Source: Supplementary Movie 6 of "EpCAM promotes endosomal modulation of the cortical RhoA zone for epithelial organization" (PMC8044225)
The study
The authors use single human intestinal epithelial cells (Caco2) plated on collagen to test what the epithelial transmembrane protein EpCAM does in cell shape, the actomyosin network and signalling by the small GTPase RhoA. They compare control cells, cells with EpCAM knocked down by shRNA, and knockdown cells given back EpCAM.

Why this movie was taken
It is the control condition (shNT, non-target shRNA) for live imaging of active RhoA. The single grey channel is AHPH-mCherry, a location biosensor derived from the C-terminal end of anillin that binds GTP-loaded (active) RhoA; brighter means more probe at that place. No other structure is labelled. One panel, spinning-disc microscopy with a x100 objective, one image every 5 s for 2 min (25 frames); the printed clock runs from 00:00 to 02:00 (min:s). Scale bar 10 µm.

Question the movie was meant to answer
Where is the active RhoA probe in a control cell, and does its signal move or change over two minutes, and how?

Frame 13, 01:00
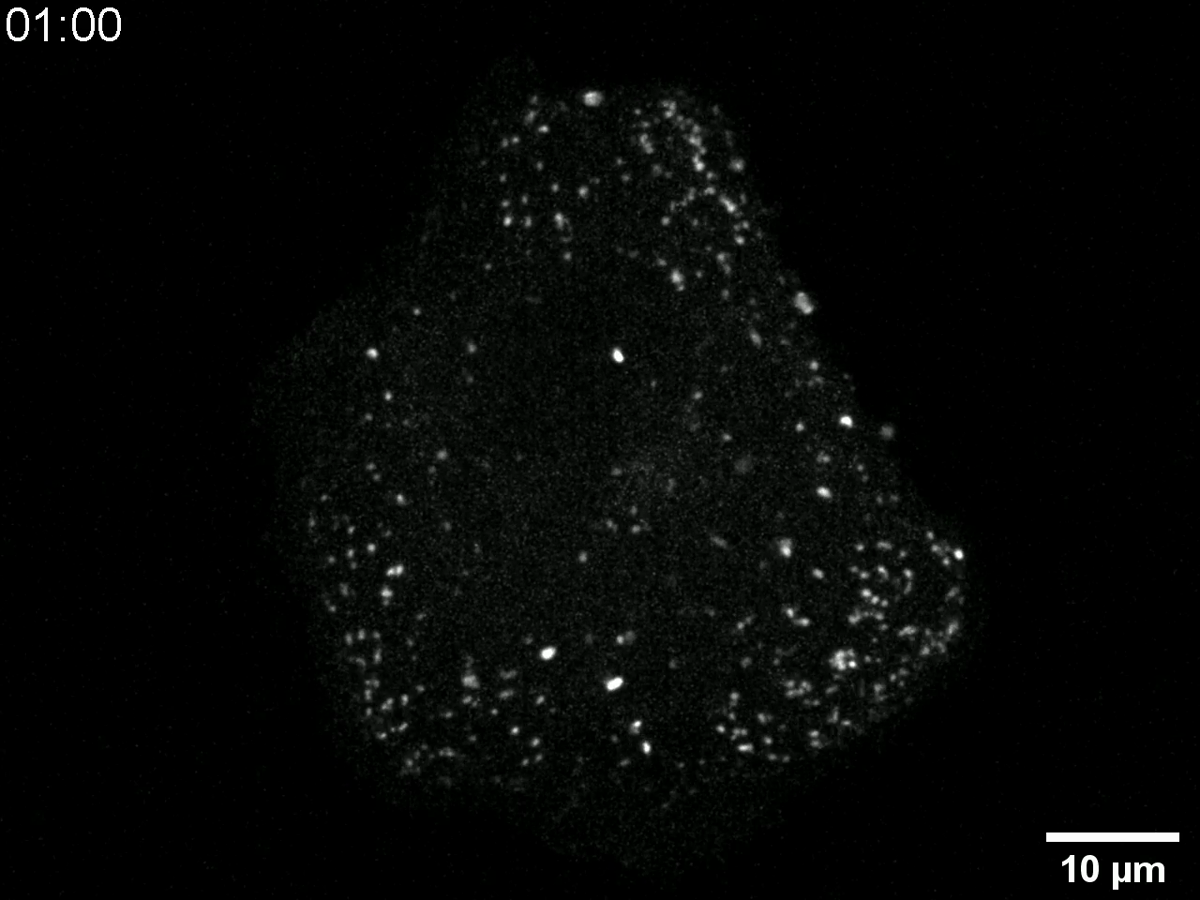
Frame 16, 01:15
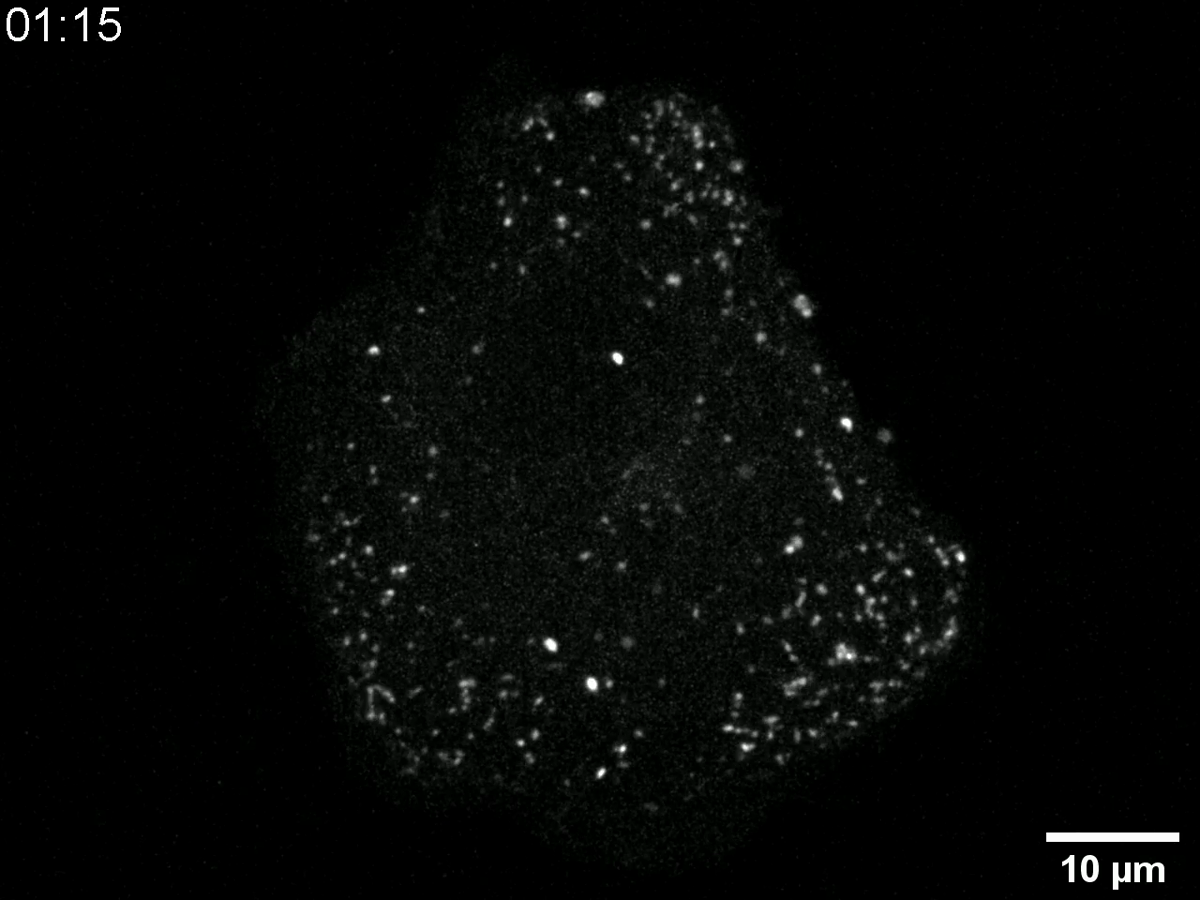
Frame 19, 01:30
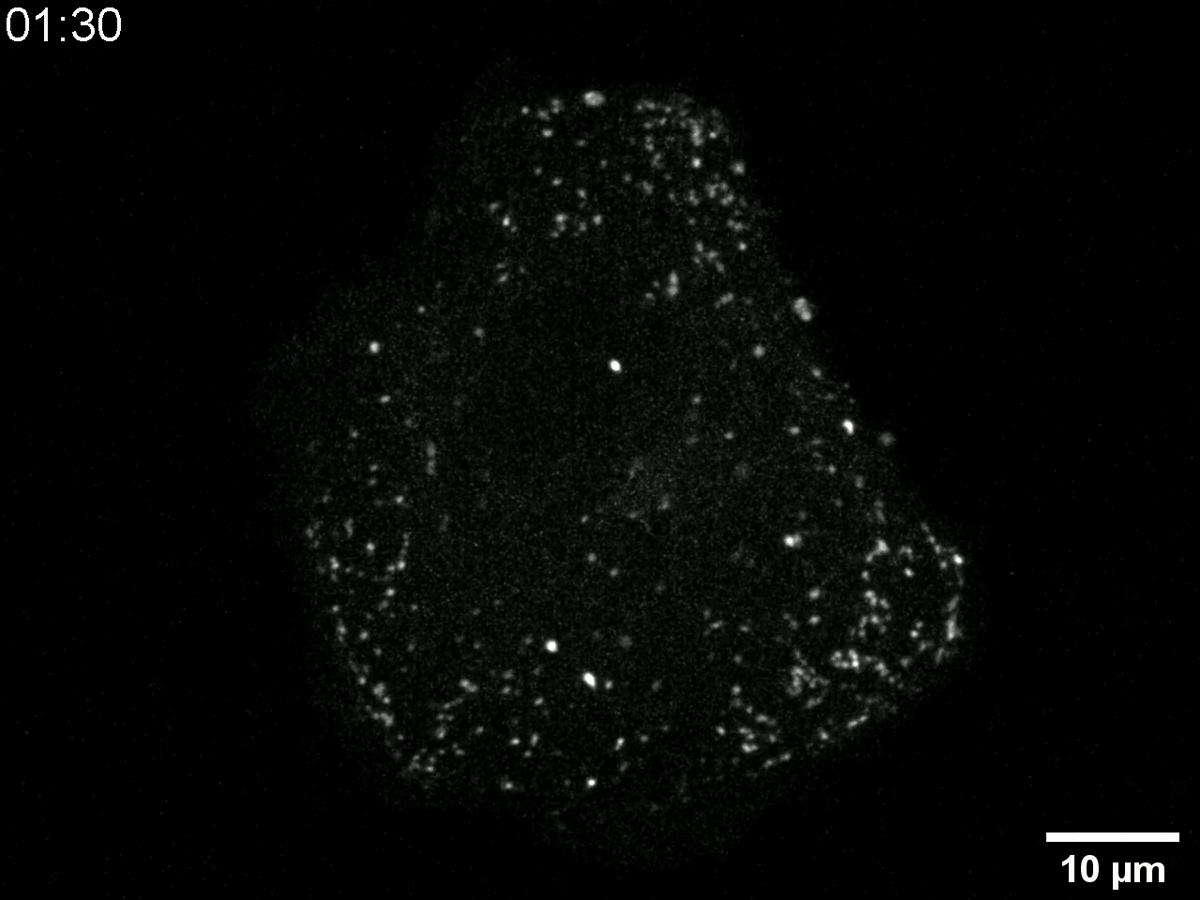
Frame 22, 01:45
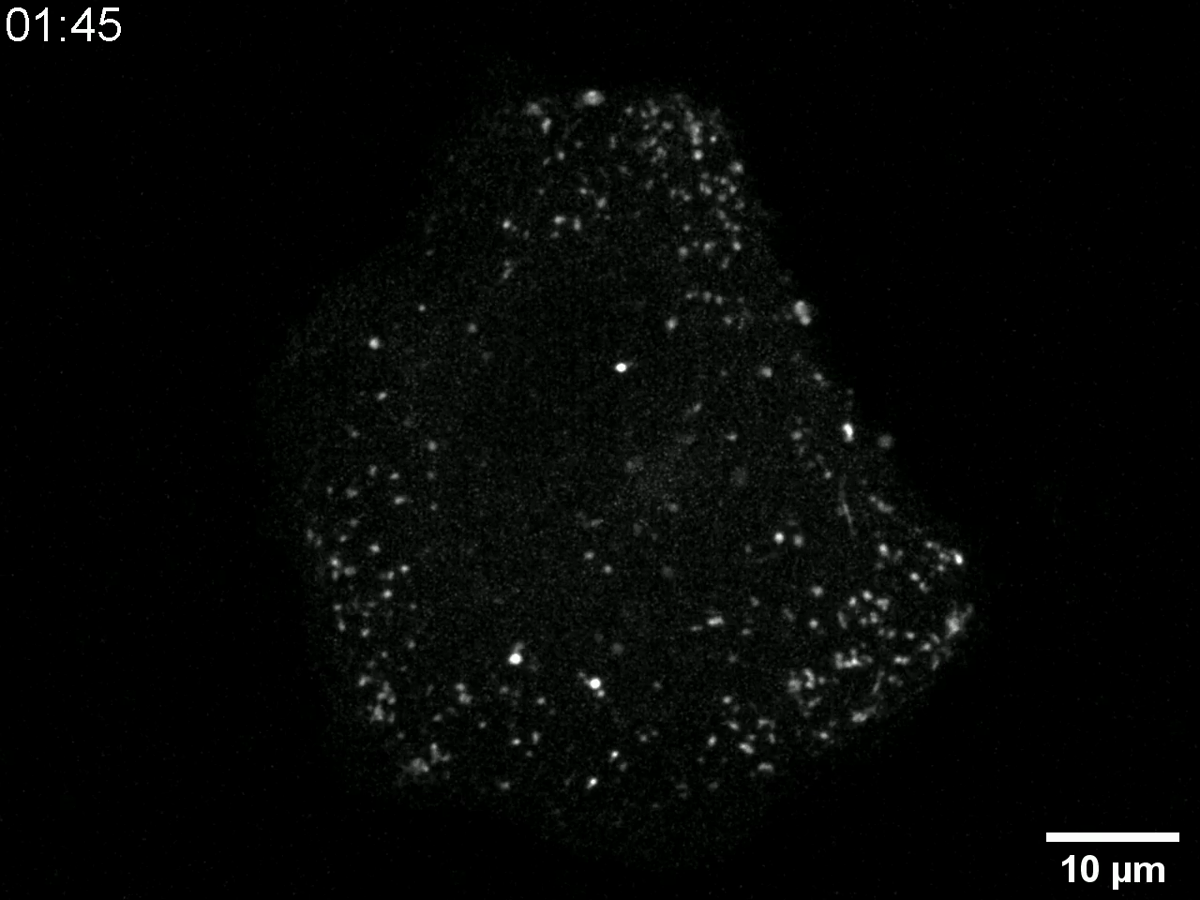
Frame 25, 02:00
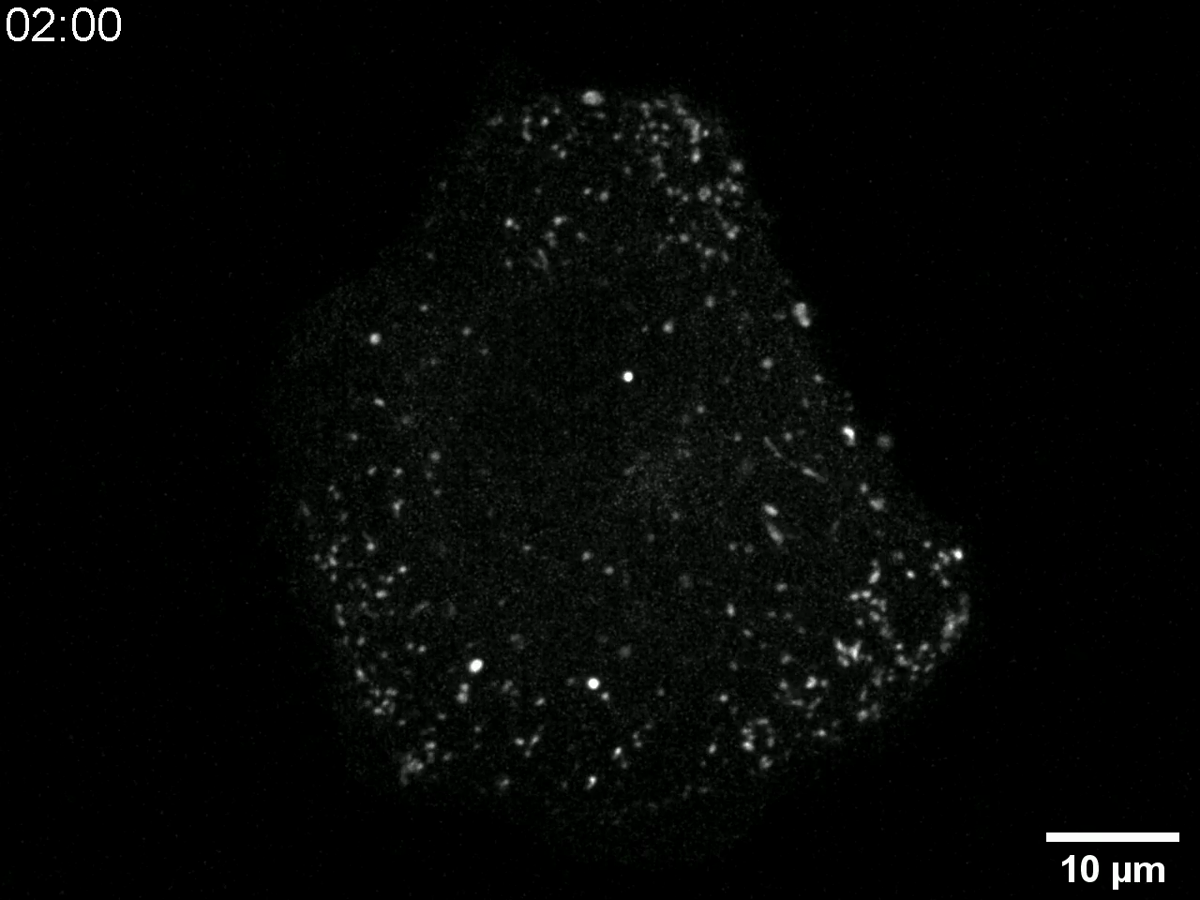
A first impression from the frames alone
Thin probe-positive lines several micrometres long appear only in the last 15 s. Seen: a faint line about 4 µm long at 01:45 becomes beads on nearly the same path at 01:50, is a line again at 01:55, and fades by 02:00, when a differently oriented segmented line about 5 µm long lies nearby. No line as long and continuous is clear in this region earlier. Known: EHD1-positive recycling endosomes can be tubular, and the companion movie places AHPH puncta with EHD1. Inference: membrane tubules may carry the probe and bead or break. Several vesicles on one track would also fit. Light stress causing tubulation late in imaging is possible.

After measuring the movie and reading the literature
Brief thin RhoA-probe lines: real, cause unsettled
In one gut cell, thin lines of an active-RhoA probe flash up in three of the last four images, but similar lines occur earlier elsewhere in the cell, and these images cannot tell a fast vesicle smeared during the exposure from a short-lived membrane tube.

First, what could not be tested: there is no membrane or microtubule marker, raw plane, exposure time or fast imaging of this event. The cause of the lines is inferred.

Seen: in one control cell, thin lines appear in one flank in 3 of the last 4 frames. At 01:45 a 4.4 um line stands 22 grey levels above its flanks; the same path in the other 24 frames gives -17 to +9. At 01:50 there are two spots, at 01:55 a straighter line about 3.2 um long, at 02:00 a two-part oblique line about 5.6 um end to end. The 01:45 and 01:55 lines differ by 1.2 um at their lower ends, so one persisting structure is not shown.

The late start holds for this flank but not for the whole cell. Of 83 line-like ridges, 69 lie in the first 21 frames (3.29 per frame) and 14 in the last four (3.50). Against me, ridges of at least 3 um rise from 1.71 to 2.25 per frame, on four late frames only, and faint long ones are absent in frames 1-8. Injected lines are found at equal or lower rates early (42/60 and 29/60) than late (34/48 and 33/48), so poor early detection exaggerates rather than hides a late rise. The rescue cell has lines by eye in frames 12, 13 and 16; 1 of 5 other movies repeats the finding clearly.

I lean towards moving vesicles smeared within a time point, about 0.5. Each line holds about one to three median puncta of light, and three bright puncta (f5, f14, f24) visibly stretch and then become compact. Against this, the required speed, about 1-4 um/s, exceeds the tracked speeds in Fig. 6h; saturation spoils the light test; and no vesicle can be followed into the 01:45 line.

A thin tubule is about 0.35. Supplementary Fig. 8c, which I had not opened before, shows short AHPH rods in a control cell, so elongated probe structures are not confined to knockdown cells. They are much shorter than these lines. The 1 s control movie gave 0 of 233 single-frame ridges, which supports neither reading strongly and had no positive control.

The source already plots the last line: in Fig. 6d the final time point, in blue, shows the two-part line in this flank, without comment. Its text reports moving AHPH vesicles in controls and tubular AHPH compartments in knockdown cells. Live endosomal tubule fission is known (PMC3091875). What is left is brief 3-5 um lines in one control and one rescue cell. Single-plane imaging at 5-10 images/s with EHD1 would separate a travelling spot from a standing tube.

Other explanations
1. Thin membrane tubule carrying probe, about 0.35. For: narrow, gently bent 4.4 um line; short AHPH rods in control cells (Supp. Fig. 8c, a check, clearly shorter than these lines); short EHD1 rods (Supp. Fig. 10a); AHPH enters EHD1 compartments. Against: changes angle and shape each 5 s; no one-frame line in Movie 9 (0 of 233); no marker.
2. A single tubule that beads and breaks, within rival 1, about 0.1. For: line, spots, line. Against: returns as a line 1.2 um away at the lower end.
3. Several vesicles on one track, about 0.1. For: two spots at f23, puncta rows elsewhere. Against: no clear gaps at f22 or f24.
4. Light-stress tubulation, <0.05. Against: 3.29 and 3.50 ridges per frame. For: longer ridges rise slightly (1.71 to 2.25) and the flank lines are late. Light dose was not varied, so untested.
5. Noise or splice, <0.02: contrast +21.9 (f22), +31.8 (f24), +40.6 (f25); no repeated frames.

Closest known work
Nearest, opened: PMC8044225 (source). Same: moving AHPH vesicles, tubular AHPH in knockdown, f25 line visible in Fig. 6d, short rods in Supp. Fig. 8c. Left as new: only that 3-5 um lines come and go within 5 s in control and rescue cells, not described in passages read. PMC3091875 (opened passages): live fission of early-endosome tubules, 2 s imaging; other cargo, no RhoA probe. Listed, not opened: PMC4214196, PMC7511005 (EHD1-linked vesiculation and fission), PMC8113518, PMC7948492 (tubular recycling endosomes). Six searches only.

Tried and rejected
Line-continuity score: favoured bright puncta, timed out. First even-line count included the scale bar; recounted in a check. Movie 9 persistence test ran (0 of 233), then the script crashed, so EHD1 and Movie 11 counts were not obtained. Light-conservation test on streaks: inconclusive because of saturation and merging. Straight-path contrast is also raised by puncta (f1, f7, f16-17), so it shows only that puncta use that strip. My earlier label 'artefact' is withdrawn: it was firmer than the evidence.

